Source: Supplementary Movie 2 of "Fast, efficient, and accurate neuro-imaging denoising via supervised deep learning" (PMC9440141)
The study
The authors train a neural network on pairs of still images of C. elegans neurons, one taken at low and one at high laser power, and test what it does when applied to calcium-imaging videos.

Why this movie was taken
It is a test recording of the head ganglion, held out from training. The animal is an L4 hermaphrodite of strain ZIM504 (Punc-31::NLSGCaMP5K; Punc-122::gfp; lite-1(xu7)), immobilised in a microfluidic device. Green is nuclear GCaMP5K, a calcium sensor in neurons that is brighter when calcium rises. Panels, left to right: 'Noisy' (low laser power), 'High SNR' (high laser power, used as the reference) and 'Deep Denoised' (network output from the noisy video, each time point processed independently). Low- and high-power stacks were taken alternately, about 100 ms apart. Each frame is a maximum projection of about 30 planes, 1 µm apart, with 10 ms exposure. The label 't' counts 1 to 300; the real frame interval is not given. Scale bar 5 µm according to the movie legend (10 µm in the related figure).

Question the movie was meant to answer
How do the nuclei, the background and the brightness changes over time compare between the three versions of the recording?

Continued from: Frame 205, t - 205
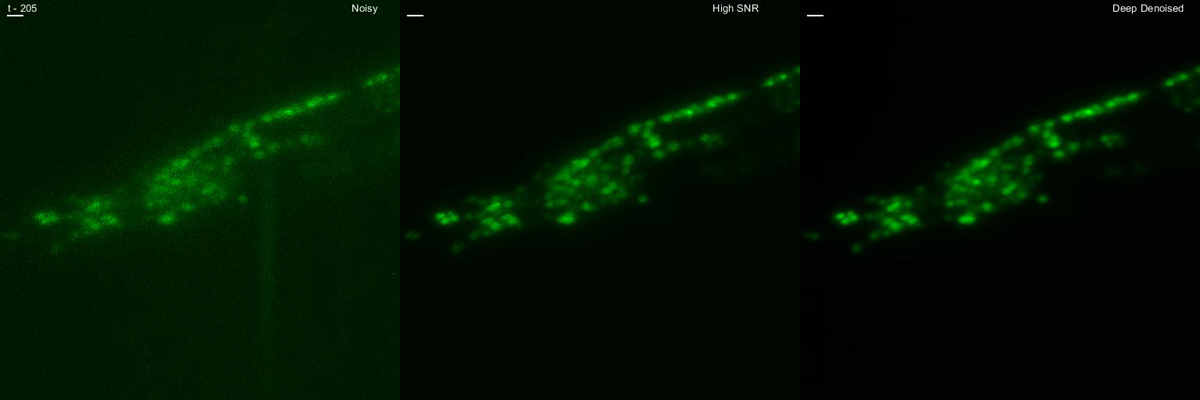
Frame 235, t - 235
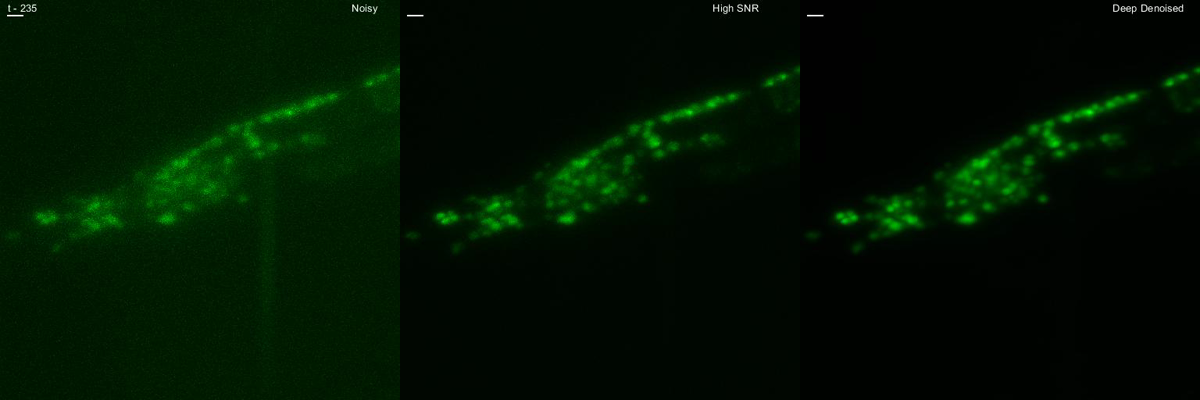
The network finishes its switch and then gradually settles. By t 206 to 207 the ganglion and cord nuclei of the long bout are back at or below baseline, and the two nuclei that mark the transition peak near t 206 to 207 and fade by about t 210. The opposing set follows: nuclei at the front of the cord file and just beyond its gap peak near t 210, then decline. The ganglion's front and middle lose their separate bright cells and look hazier.

The faint nucleus at the ganglion's front, cord-side edge becomes easier to see because its calcium rises slowly, by almost half between t 205 and about t 225 to 230. It has been active in each earlier state of this kind, the rise is present in all three versions, and the tissue hardly moves, so a tilt exposing the cell is unlikely. By t 235 it is still raised, whereas the cord-file members have mostly relaxed.

The opposing state is weakening without a new bout replacing it. The high-power neurons dim together at t 220 while the denoised ones stay bright, so that dip is probably display rescaling.

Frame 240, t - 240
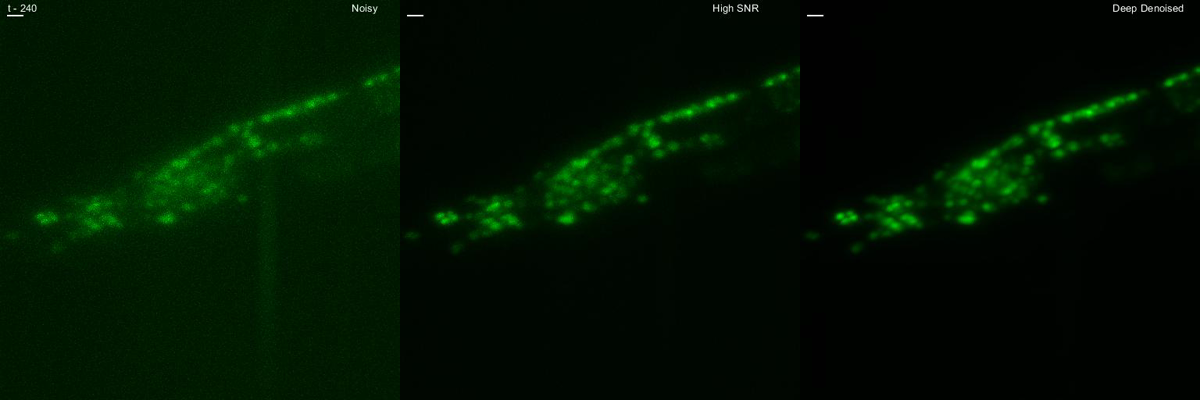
The head neurons show no clear change in nuclear calcium over these few time points. The front and middle of the large ganglion stay hazy in all three versions, while its edge nuclei, the anterior cluster and the even cord keep their relative brightness. The faint nucleus at the ganglion's front, cord-side edge is still visible at t 240, though slightly down from its maximum, so the opposing state is fading rather than being replaced by a new cord bout.

The low-power blackouts at t 236 and t 239 are again not silencing, since the high-power neurons stay bright. At t 236 the network turns two intense points outside the ganglia into a nucleus-like pair that could be mistaken for co-active neurons; the reference shows no cells there, and both are gone by t 237. At t 239, with one point at the field's edge, the denoised neurons dim less and keep their pattern, as expected if the point's restored intensity sets the display range.

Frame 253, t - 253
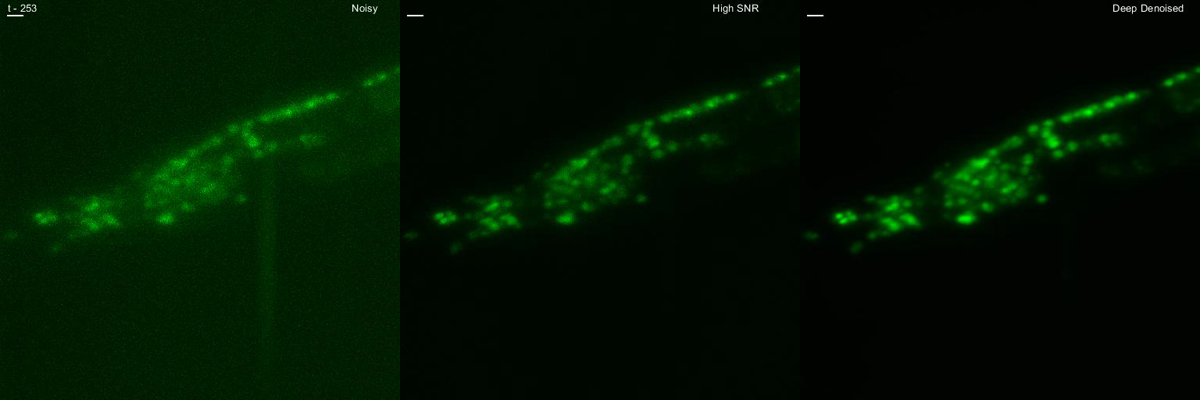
The head neurons hold nearly steady nuclear calcium through this interval. The edge nuclei of the large ganglion, the anterior cluster and the file of cord neurons keep their positions and almost the same relative brightness in all three versions. The ganglion's front and middle remain hazy, with small differences between nuclei that come and go within a few time points, so they do not amount to activity changes. The cord nuclei that led the bouts creep up by only a few per cent, and none takes a clear lead, so no new bout begins.

The faint nucleus at the ganglion's front, cord-side edge becomes harder to see by t 253. It loses roughly a tenth of its signal in all three versions, so its calcium is probably relaxing as the last activity of the opposing set dies away.

By t 253 the high-power neurons look dimmer together while the denoised ones look brighter, and these opposite overall shifts point to display scaling rather than a network-wide change in activity.

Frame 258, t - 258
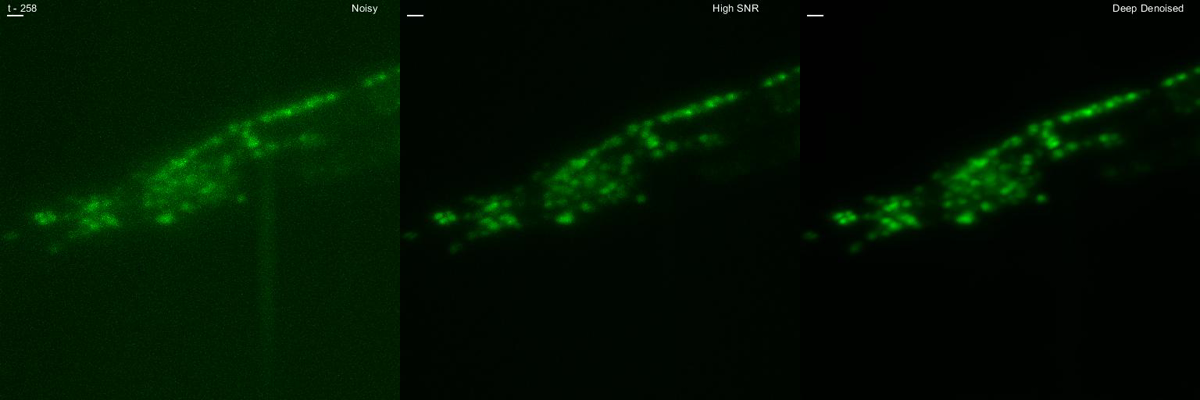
The head neurons show no clear change in nuclear calcium over these few time points. The large ganglion's edge nuclei, the anterior cluster and the even cord keep their relative brightness, and its middle stays hazy. The faint nucleus at the ganglion's front, cord-side edge can still be made out at t 256 to 258 at about the same low level, so its decline has levelled off.

The low-power blackouts at t 254 and t 257 are again not silencing, since the high-power neurons stay bright. At t 254 the network's false spot lies far from any neuron. At t 257 it falls on or beside a real nucleus in the short row next to the cord, where it could pass for that cell firing. The reference shows no flash there, and the cell looks as dim as before by t 258, whereas nuclear calcium would probably fade more slowly.

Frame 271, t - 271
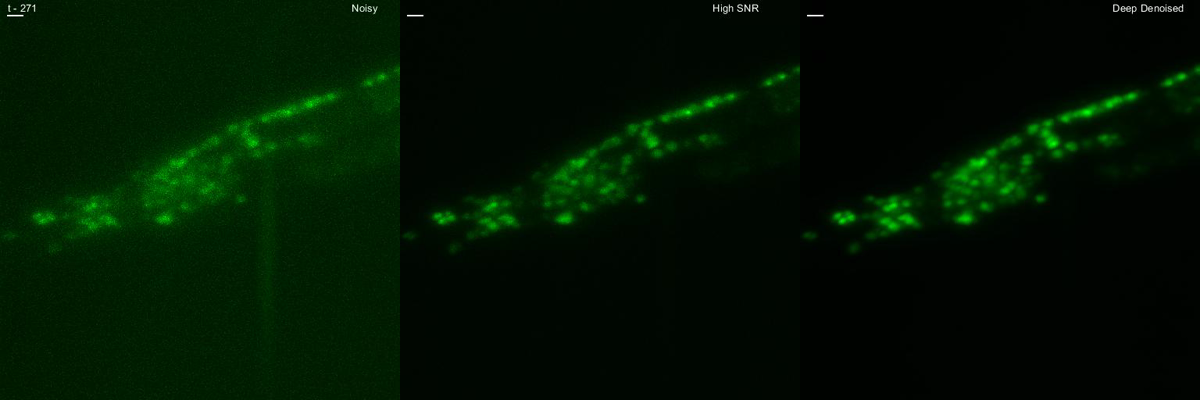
The head neurons hold steady nuclear calcium, and neither of the two opposing sets becomes active. The front ganglion and cord nuclei that led the earlier bouts stay within a few per cent of their starting level, and the ring-side nucleus stays low. Nuclei in the middle of the large ganglion vary in contrast against the haze at low power, but the high-power reference shows no matching lasting change in any of them, so a calcium fall there is not supported.

This quiet contrasts with the repeated switching up to t 205. The command circuits may have settled in a low-activity or weakly held state, as restrained worms can, or their drive may have become too weak for this slow nuclear sensor. The recording cannot tell these apart, and it carries no behaviour to show whether the animal is resting.

The low-power ganglia dim together around t 265 to 267 and recover by t 271 without a matching lasting high-power swing, again favouring display scaling over network-wide quietening.

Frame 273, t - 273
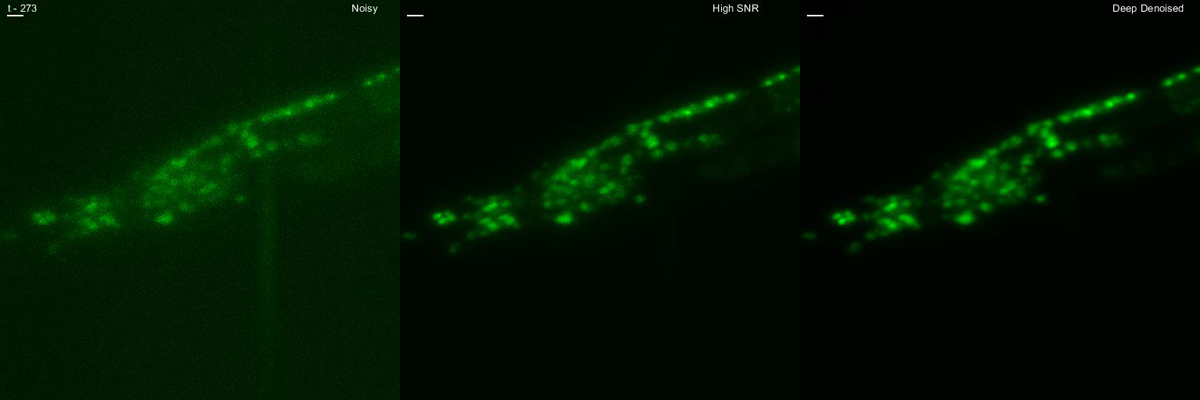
The head neurons show no clear change in nuclear calcium over these two time points. The large ganglion's edge nuclei, the anterior cluster and the even cord keep their relative brightness in all three versions, and no member of either opposing set takes a lead. The low-power nuclei dim slightly together while the high-power ones brighten slightly together, as display scaling would do; real activity would not change every cell in opposite directions in two stacks about 100 ms apart.

The low-power blackout at t 272 is again not silencing, since the high-power neurons stay bright. The network turns the isolated point into a nucleus-like spot just outside the anterior cluster, on its cord side and close to the presumed nerve ring. There it could pass for an otherwise silent neuron firing, but the reference shows no matching cell and the spot is gone by t 273. The denoised neurons keep their pattern beneath it, only dimmer, as a reset display range would predict.

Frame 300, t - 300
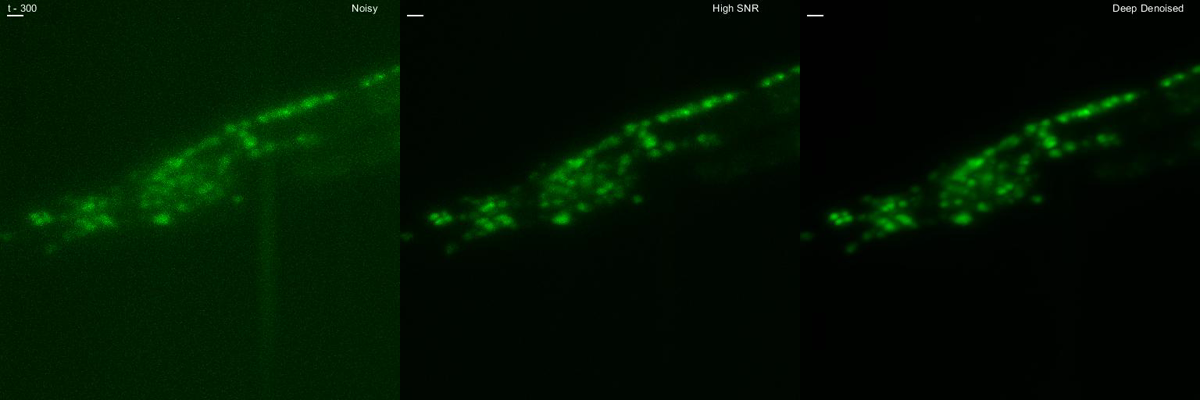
The head neurons end the recording in a quiet state, with no bout of the cord and ganglion set since about t 205. The large ganglion's edge nuclei, the anterior cluster and the cord keep almost the same relative brightness in all three versions. Nuclei at the front of the cord file, and one beyond its gap, edge up by several per cent after about t 290, which might be the start of renewed activity in the opposing set but is too small to call.

The clearest change is mechanical: the anterior cluster and large ganglion creep noseward by a small fraction of a scale bar, opposite to the drift noted by t 76, while the cord moves less. Residual muscle tension or slow relaxation in the device could shift the tissue this way.

The five synchronous rises between t 33 and t 205 therefore remain the best-supported calcium events, because the same cells repeat them in a similar order in all three versions. The denoised version retained them without using neighbouring time points, but its isolated one-frame spots cannot be trusted as activity.

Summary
The head neurons of this immobilised L4 worm report calcium from their nuclei: depolarisation admits calcium, some reaches the nucleus, and GCaMP5K brightens. The readout is slow but separates crowded cells.

The main event is repeated switching between two opposing sets of neurons. One set, including cord nuclei near the end of the row and beyond the gap and nuclei in the front and middle of the large ganglion, rises together five times, at about t 33 to 54, 60 to 73, 104 to 114, 128 to 138 and 183 to 205. The front ganglion nuclei start with or before the cord nuclei, and one mid-ganglion nucleus joins late. The other set, bordering the presumed nerve ring and at the front of the cord file, is brightest between most bouts. One front ganglion nucleus brightens briefly as three of the five bouts end (t 55, 114 and 206). No bout follows t 205, and the head is quiet by about t 240. A central ganglion nucleus declines slowly until about t 76. The anterior cluster stays nearly steady apart from cells at its rear edge. The tissue drifted tailward by t 76 and partly back by t 300.

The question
The movie answers this partly. The main nuclei match in all three versions; low power buries dim ones in haze, while the denoised background is nearly as dark as the reference, or darker. All five bouts and the opposing rises appear in every version with onsets within a few time points. Averaged over six main bout nuclei, activity correlates with the reference at 0.97 for low power and 0.95 for the denoised output, so denoising sharpens the image more than it improves averaged traces. In the quiet late part, flicker between time points is about 2% at high power, 4% at low power and 5% after denoising. Isolated points blank the low-power display at eleven time points, including t 26, 126, 236 and 257, and become false nucleus-like spots after denoising; the reference itself dims at ten, including t 82. Changing display ranges prevent measuring how faithfully amplitudes are kept.

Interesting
The two sets exclude each other in a restrained worm. They could be backward and forward command states, as other immobilised worms alternate between these (PMC6624016) and A-class cord motor neurons receive AVA input (PMC5780044). I am confident of the switching, but not of the direction or the cells' identities. NeuroPAL labelling, and silencing AVA or AVB, would test this.

A nucleus active only as some bouts end could be a turn neuron such as SMDV or RIV, which are active in turns after reversals (PMC13246447). I am moderately confident of the timing and unsure of its identity. Labelling it, and silencing it to see whether bouts lengthen, would test this.

A faint ring-like signal beside the cord at the tailward end grows about threefold relative to a steady neuron by t 120, then levels off and does not fall as the tissue drifts back. It could be a coelomocyte expressing Punc-122::gfp, or gut autofluorescence, entering the focal range or truly brightening. I am fairly confident of the increase, not of its source. Imaging worms without that reporter, with spectral imaging, would test it.

